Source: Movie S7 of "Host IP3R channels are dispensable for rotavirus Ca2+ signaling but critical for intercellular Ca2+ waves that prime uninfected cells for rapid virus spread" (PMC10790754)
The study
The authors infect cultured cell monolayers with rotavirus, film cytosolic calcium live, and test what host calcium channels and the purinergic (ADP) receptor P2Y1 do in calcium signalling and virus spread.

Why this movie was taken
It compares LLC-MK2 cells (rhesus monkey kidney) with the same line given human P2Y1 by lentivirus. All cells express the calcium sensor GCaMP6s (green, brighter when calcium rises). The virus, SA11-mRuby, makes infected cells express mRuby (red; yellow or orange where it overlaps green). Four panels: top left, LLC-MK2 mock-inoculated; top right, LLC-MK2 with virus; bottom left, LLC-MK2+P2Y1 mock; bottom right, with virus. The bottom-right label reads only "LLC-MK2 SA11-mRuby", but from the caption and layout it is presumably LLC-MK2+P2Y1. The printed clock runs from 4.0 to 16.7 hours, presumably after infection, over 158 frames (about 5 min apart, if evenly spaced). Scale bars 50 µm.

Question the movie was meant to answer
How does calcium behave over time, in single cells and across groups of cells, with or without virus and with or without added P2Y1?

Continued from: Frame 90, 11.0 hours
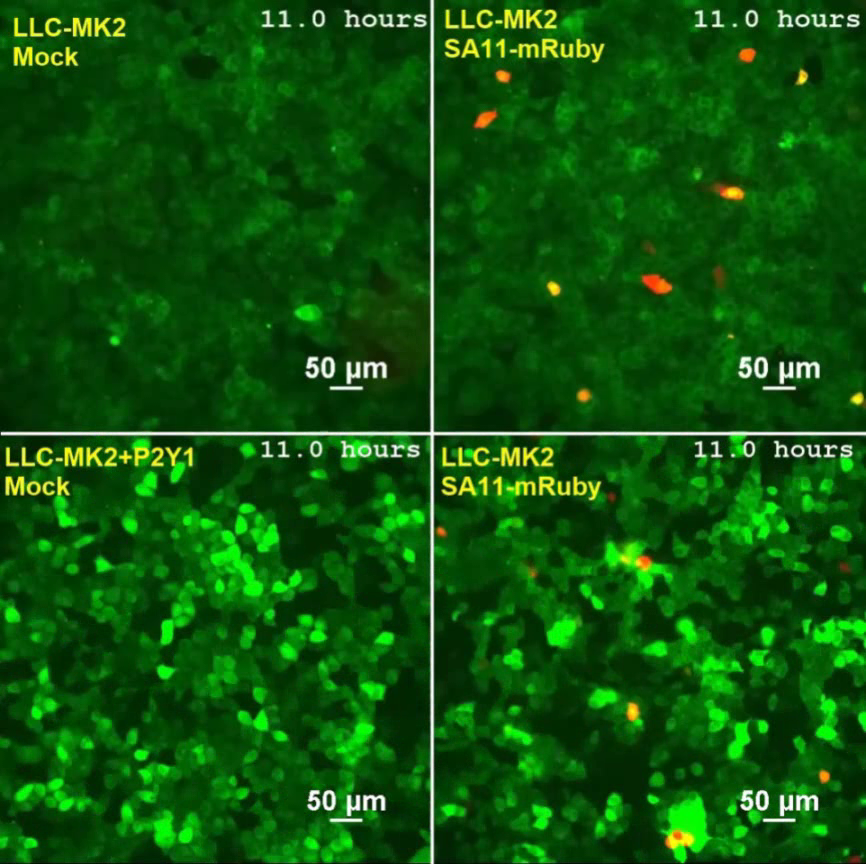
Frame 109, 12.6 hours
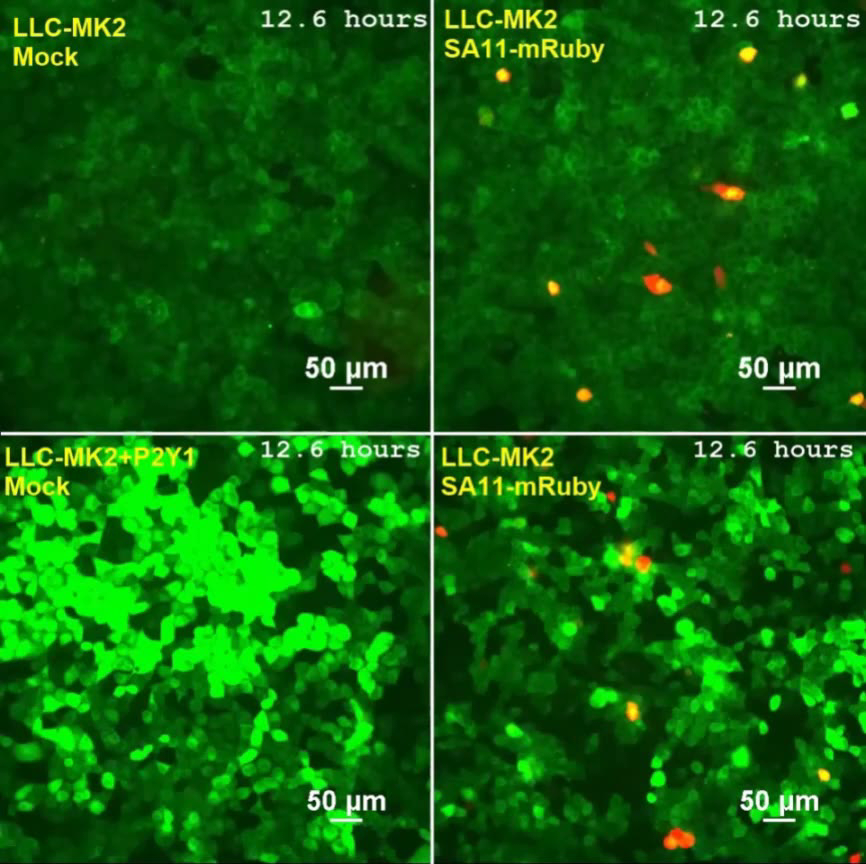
Uninfected P2Y1-expressing cells have just mounted a calcium response as large as any in the inoculated monolayer so far. In the mock layer only small clusters flicker until 12.5 hours; by 12.6 a region roughly 450 µm across is nearly saturated. Perhaps one stressed or dying cell released nucleotide and neighbours relayed it through P2Y1, though no source is visible. This corrects my reading of the 9.3-hour response: neither its size nor its synchrony needs virus.

Infected cells meanwhile keep pairing with local responses. The left-edge infected cell is bright among active neighbours at 11.2, 11.4 and 11.8 hours, the first within patches spread over much of the field. At 11.8 a patch about 120 µm across fires beside a faint mRuby-positive cell. At 12.0 both cells of the upper pair turn calcium-rich inside a saturated group about 150 µm across, gone one sample later. Patches near infected cells at the lower right flare at 11.5, 12.0 and 12.2. The lowest pair is mostly mRuby after 11.0, brightening at 12.3 without clearly recruiting neighbours.

In the parental monolayer, one infected cell gains strong calcium signal at 11.5 hours, then rounds and loses most of its mRuby by about 12.2; another loses it between 12.4 and 12.6. This fits calcium overload before membrane failure. Neighbours do not respond.

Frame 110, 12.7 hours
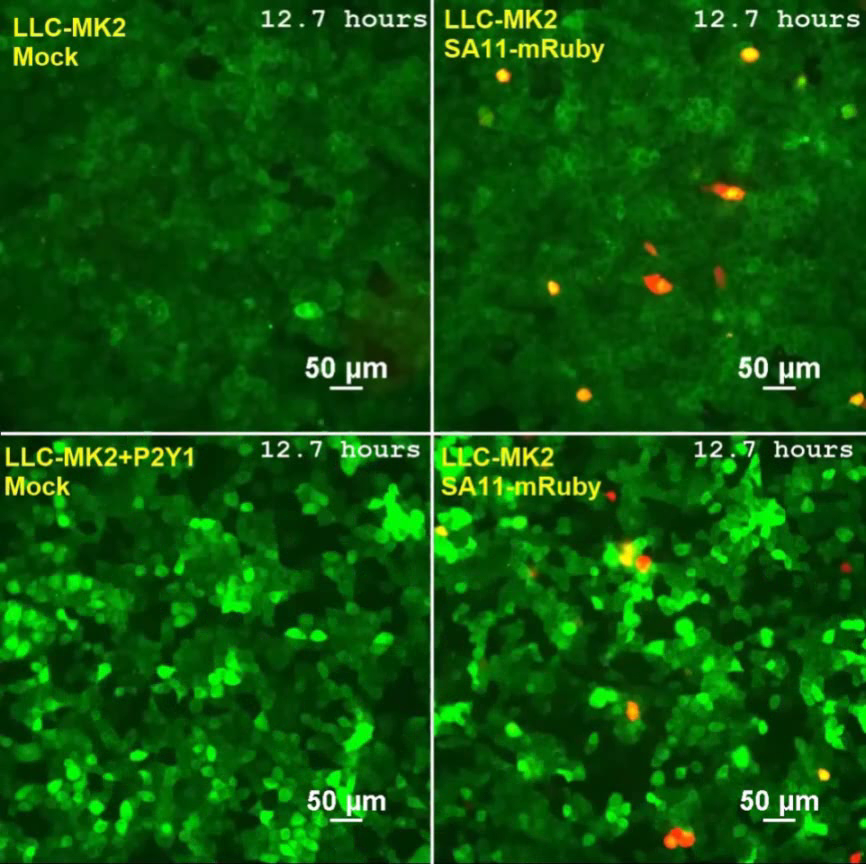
The uninfected P2Y1-bearing cells have cleared their large calcium rise within about one sampling step. The nearly saturated region is mostly dim again, with only scattered bright cells, so that response was a reversible calcium transient, not lasting injury across the sheet. Cells that had largely sat it out now brighten: a cluster roughly 90 µm across at upper right and many single cells in the lower third. Residual or relayed ADP could recruit them while the first responders are refractory, but no continuous front is visible. The 9.3-hour response in the inoculated layer collapsed as quickly, so fast recovery is also independent of virus.

In the inoculated P2Y1 monolayer, the infected cell at the left edge, mainly mRuby at 12.6 hours, regains GCaMP6s signal as adjacent cells light up, repeating its episodes at 10.2, 11.2, 11.4 and 11.8. Such regular return at one infected cell is good evidence for a local source. Cells below the upper infected pair brighten too, while the lowest pair stays mostly quiet.

In the parental inoculated layer, a calcium-bright cell without evident mRuby dims at the right edge; its neighbours stay unresponsive.

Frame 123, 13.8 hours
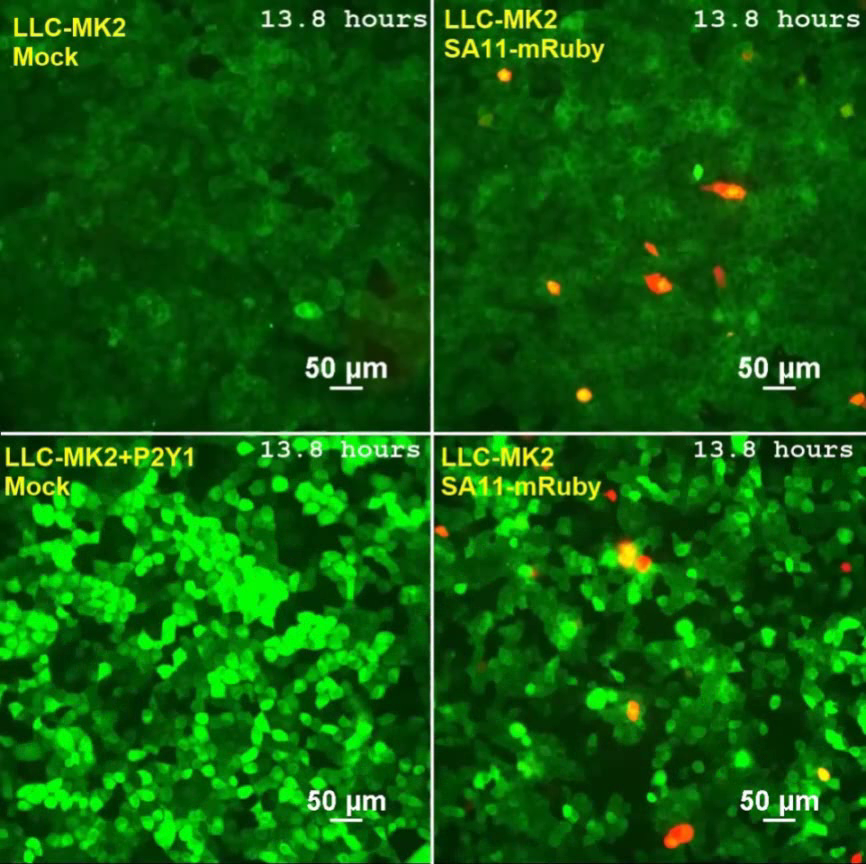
The lowest infected pair has resumed recruiting P2Y1-bearing neighbours. It regains some GCaMP6s signal by 12.9 to 13.0 hours without clearly recruiting them, and is mainly mRuby again by 13.3. At 13.6 it brightens within an intense neighbour response roughly 300 µm across, which has largely cleared by 13.8. This adds to the recurrence evidence and fits episodic ADP release, perhaps needing enough ADP, or neighbours that have refilled their ER stores. Two other groups fire in this layer: one about 135 µm long near the left edge at 12.9 without evident mRuby at its centre, and one about 130 µm across beside two infected cells at the lower right at 13.2.

Uninfected P2Y1 cells also respond en masse again. Only shifting clusters flicker until 13.6; many cells brighten at 13.7, and by 13.8 cells across most of the field are bright, most densely in an upper central band. This rise builds over two samples and is spread thinly through the sheet, unlike the dense 12.6-hour response, so a diffuse nucleotide rise is as likely as a wave from one source.

In the parental monolayer, the uppermost infected cell surges in calcium at 12.6 hours, then loses most of its mRuby by 13.0, probably by lysis or detachment. A cell without evident mRuby beside another infected cell gains calcium by 13.6, possibly early infection or stress, but the surrounding cells stay dim.

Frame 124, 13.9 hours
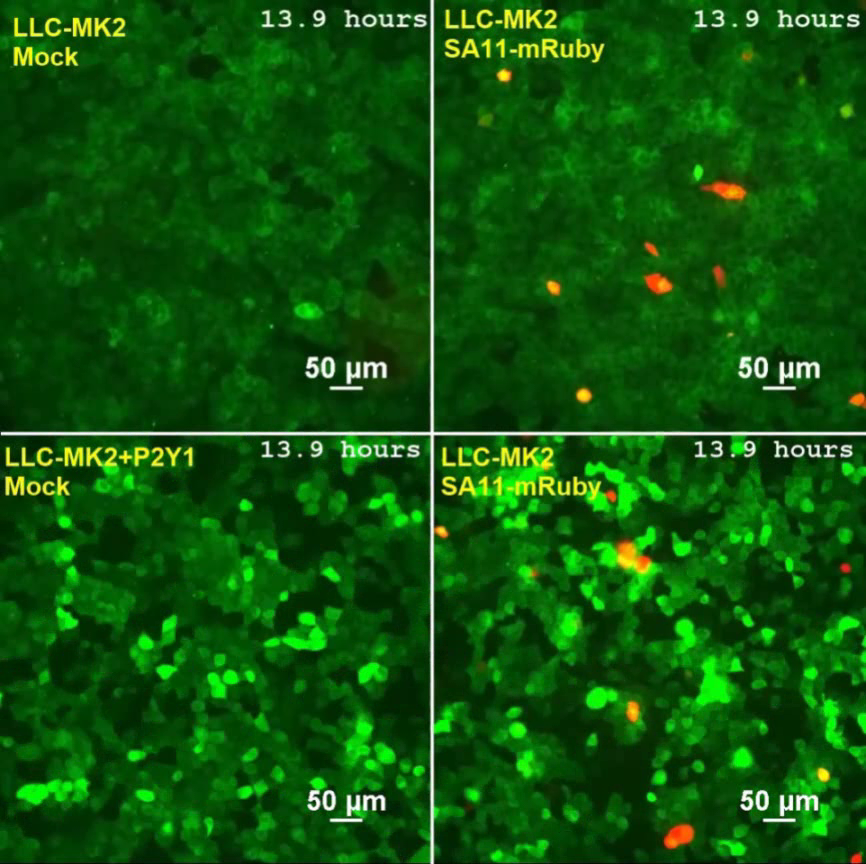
The uninfected P2Y1-bearing cells have again cleared a field-wide calcium rise within about one sampling step. The dense upper central band, nearly saturated at 13.8 hours, is now dim, leaving scattered bright cells and a few small clusters, such as one at lower left. Unlike at 12.7 hours, no large new group takes over, perhaps because most cells had already responded and are briefly refractory, with P2Y1 desensitised or ER stores refilling.

In the inoculated P2Y1 layer, the upper infected pair loses GCaMP6s signal and shifts toward mRuby, while adjacent cells and a patch about 90 µm across, around another infected cell just above, brighten. This order, infected cell first and neighbours next, fits ADP release, but the upper cell could be its own source. Another group, about 60 µm across at right centre, flares without evident mRuby. The lowest pair stays quiet.

Both parental monolayers are essentially unchanged; infected cells still do not engage their neighbours.

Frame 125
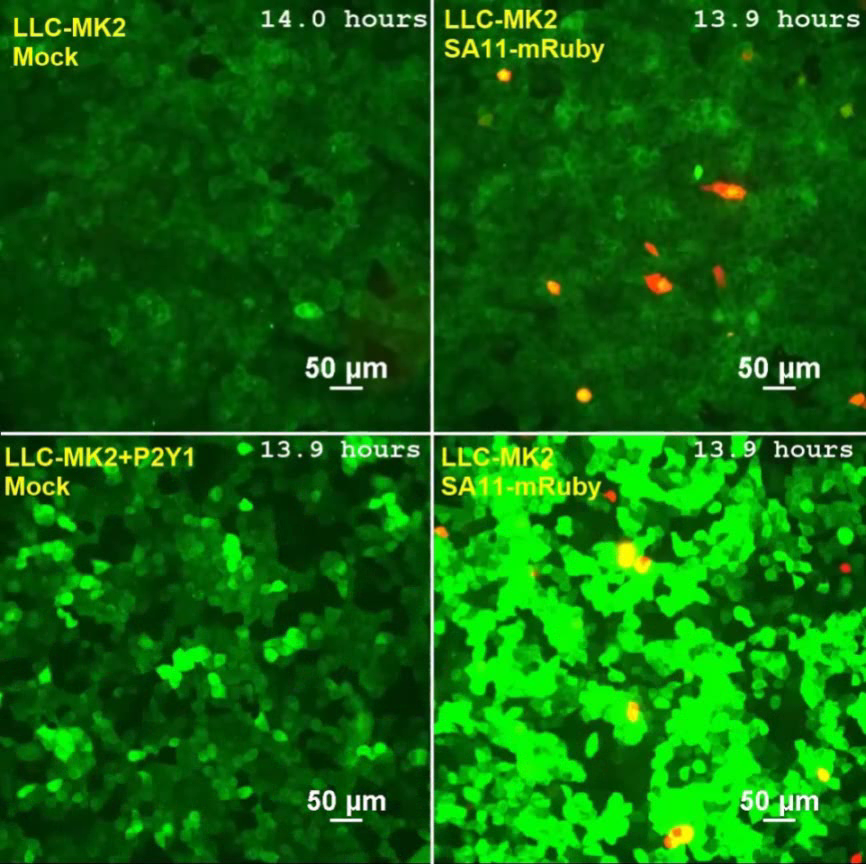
The P2Y1-bearing cells of the inoculated monolayer have now fired almost together: within one sampling step, GCaMP6s rises in cells across nearly the whole field, about 690 µm, with weaker involvement toward the upper right. The upper and lowest infected pairs regain strong calcium signal in the same step, so either could have released ADP that neighbours relayed, or both could have joined a wave begun elsewhere. Uninfected P2Y1 cells fired en masse at 12.6 and 13.8 hours, so synchrony itself does not implicate virus, but neither mock response involved as much of the sheet: about four fifths of the area rises here, against roughly half there.

Participation is uneven. The infected cell just above the upper pair stays mainly mRuby, and the patch that flared beside it dims slightly while its surroundings brighten, which hints that recent responders are partly refractory. Other recently bright cells, such as the right-central group, stay bright, so refractoriness is not general. Persistently dim gaps may hold cells with little P2Y1 or sensor.

Mock P2Y1 clusters reshuffle; both parental monolayers are essentially unchanged.

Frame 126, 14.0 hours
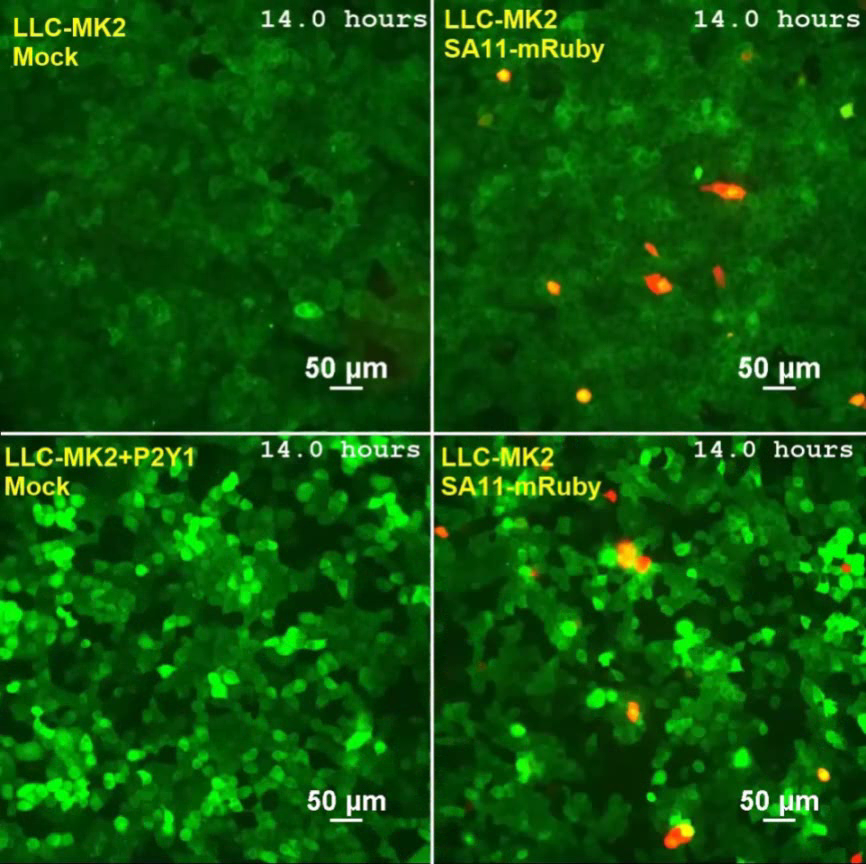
The P2Y1-bearing cells of the inoculated monolayer have cleared their field-wide calcium rise within one sampling step, as the mock layer did after 13.8 hours. Pumps probably outpaced ER release as ADP was degraded and P2Y1 desensitised. The upper infected pair loses GCaMP6s signal and shifts toward mRuby, while one of the lowest pair stays calcium-bright, so infected cells recover unevenly.

Some cells in the upper right, where involvement was weak, now brighten: a group roughly 90 µm across surrounds an infected cell near the right edge. That cell shows mainly mRuby, so it may have released ADP during a missed pulse, or its neighbours may be late, non-refractory responders to the preceding wave.

Mock P2Y1 cells brighten moderately across much of the field, including the upper central area that fired at 13.8 hours. Any refractoriness there is therefore brief or partial. In the inoculated parental layer, a cell at the right edge with at most faint mRuby gains calcium, but its neighbours stay dim.

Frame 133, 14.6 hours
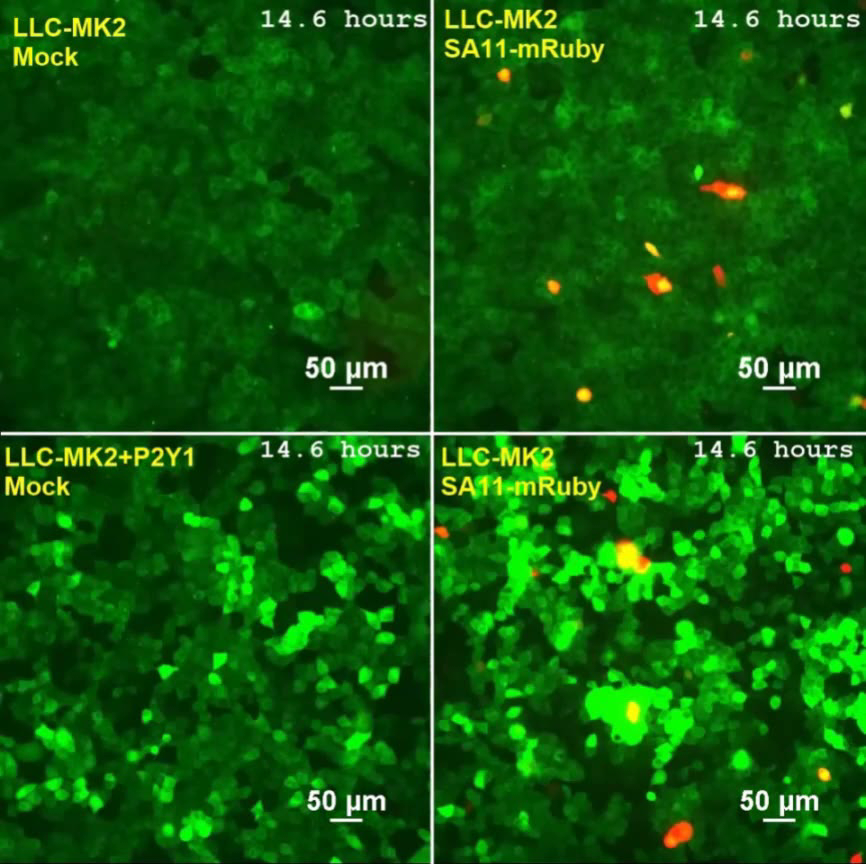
The lower central infected cell has probably released a strong pulse of ADP. With mostly dim close neighbours through 14.5 hours, by 14.6 it gains GCaMP6s signal at the heart of a nearly saturated patch of P2Y1-bearing cells up to 160 µm long. The patch lies where the cell's first strong response did, at 6.9 hours. In between, the cell brightened without clearly recruiting neighbours, so its calcium pulse may need to exceed some ADP threshold. The upper pair also pulses, bright at 14.4 and 14.6 and weaker at 14.5, with its neighbours varying in step.

Elsewhere, activity passes from the right-edge group to cells just below it at 14.1, then to a region some 400 µm long at 14.2 that clears by 14.3. Relay is possible, but an infected cell within it is already calcium-bright. The lowest pair falls quiet.

Mock P2Y1 clusters only reshuffle. In the parental layer, a slender infected cell gains calcium without engaging neighbours. An infected cell at the right corner brightens at 14.1 and then loses much of its mRuby by 14.6, again calcium first and fading after. The calcium-bright right-edge cell now looks more clearly mRuby-positive, supporting early infection.

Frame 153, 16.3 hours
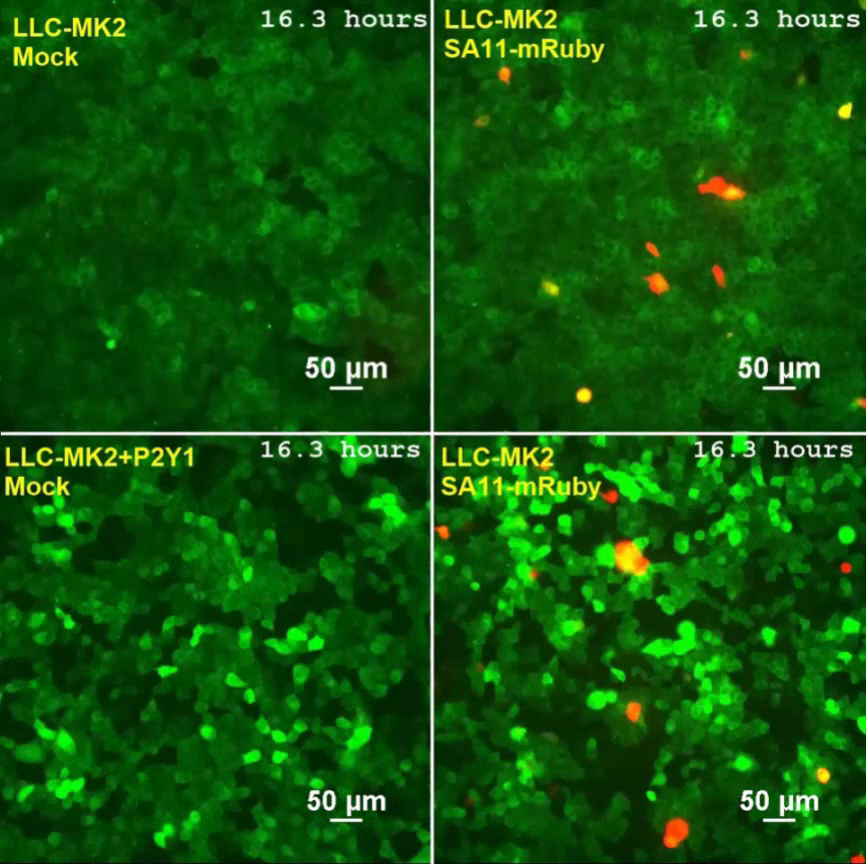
Infected P2Y1 cells continue to act as local sources. By 14.9 hours the left-edge infected cell regains GCaMP6s signal within an intense patch of neighbours roughly 150 µm across, and the response is larger at 15.6, each time gone within a sample. The lower central infected cell and its neighbours clear their 14.6-hour pulse by 14.9, and that cell becomes mainly mRuby. The lowest pair brightens almost alone at 15.0 but with a ring of neighbours about 85 µm across at 15.4. At 15.9 the upper pair becomes calcium-rich inside a bright group about 120 µm across. The same cells thus sometimes recruit neighbours and sometimes do not.

At 15.1 hours cells across roughly half of the inoculated field brighten and clear by 15.2. The mock P2Y1 layer brightens in the same sample, over about a third of the sheet and most strongly in a patch some 200 µm long, so this episode does not require virus; the coincidence may be chance or a shared disturbance.

In the inoculated parental layer, an infected cell at left centre surges in GCaMP6s signal at 15.9 hours, then loses most of its mRuby by 16.3, probably because its membrane is failing after calcium overload. The calcium-bright cell near the right edge is now strongly mRuby-positive, confirming early infection. Neighbours of both stay dim.

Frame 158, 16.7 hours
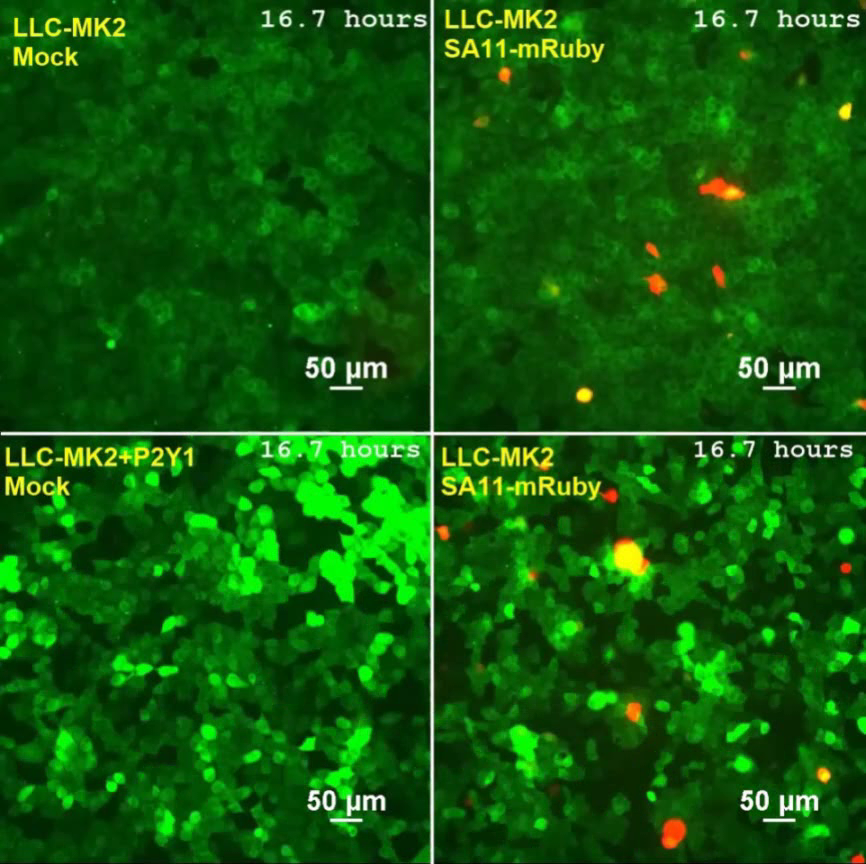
The P2Y1-bearing cells end the movie still able to signal en masse, with or without virus. In the inoculated layer, a response roughly 200 µm across fills the upper left at 16.4 hours, and the left-edge infected cell gains GCaMP6s signal in the same sampling step. The lowest infected pair also pulses with its close neighbours, and nearly everything clears by 16.5. This again pairs infected cells with local responses, probably through ADP, though the frames cannot show which fired first. By 16.7 the upper pair becomes calcium-rich while nearby cells stay modest, so an infected cell's calcium rise does not always recruit neighbours.

In the mock P2Y1 layer, only clusters flicker until 16.6; by 16.7 a region over 200 µm across at upper right is saturated without a visible source, as expected if released nucleotide is relayed.

In the inoculated parental layer, the left-centre infected cell fades almost to background, supporting membrane failure. Its neighbours stay dim, and the parental mock layer remains quiet.

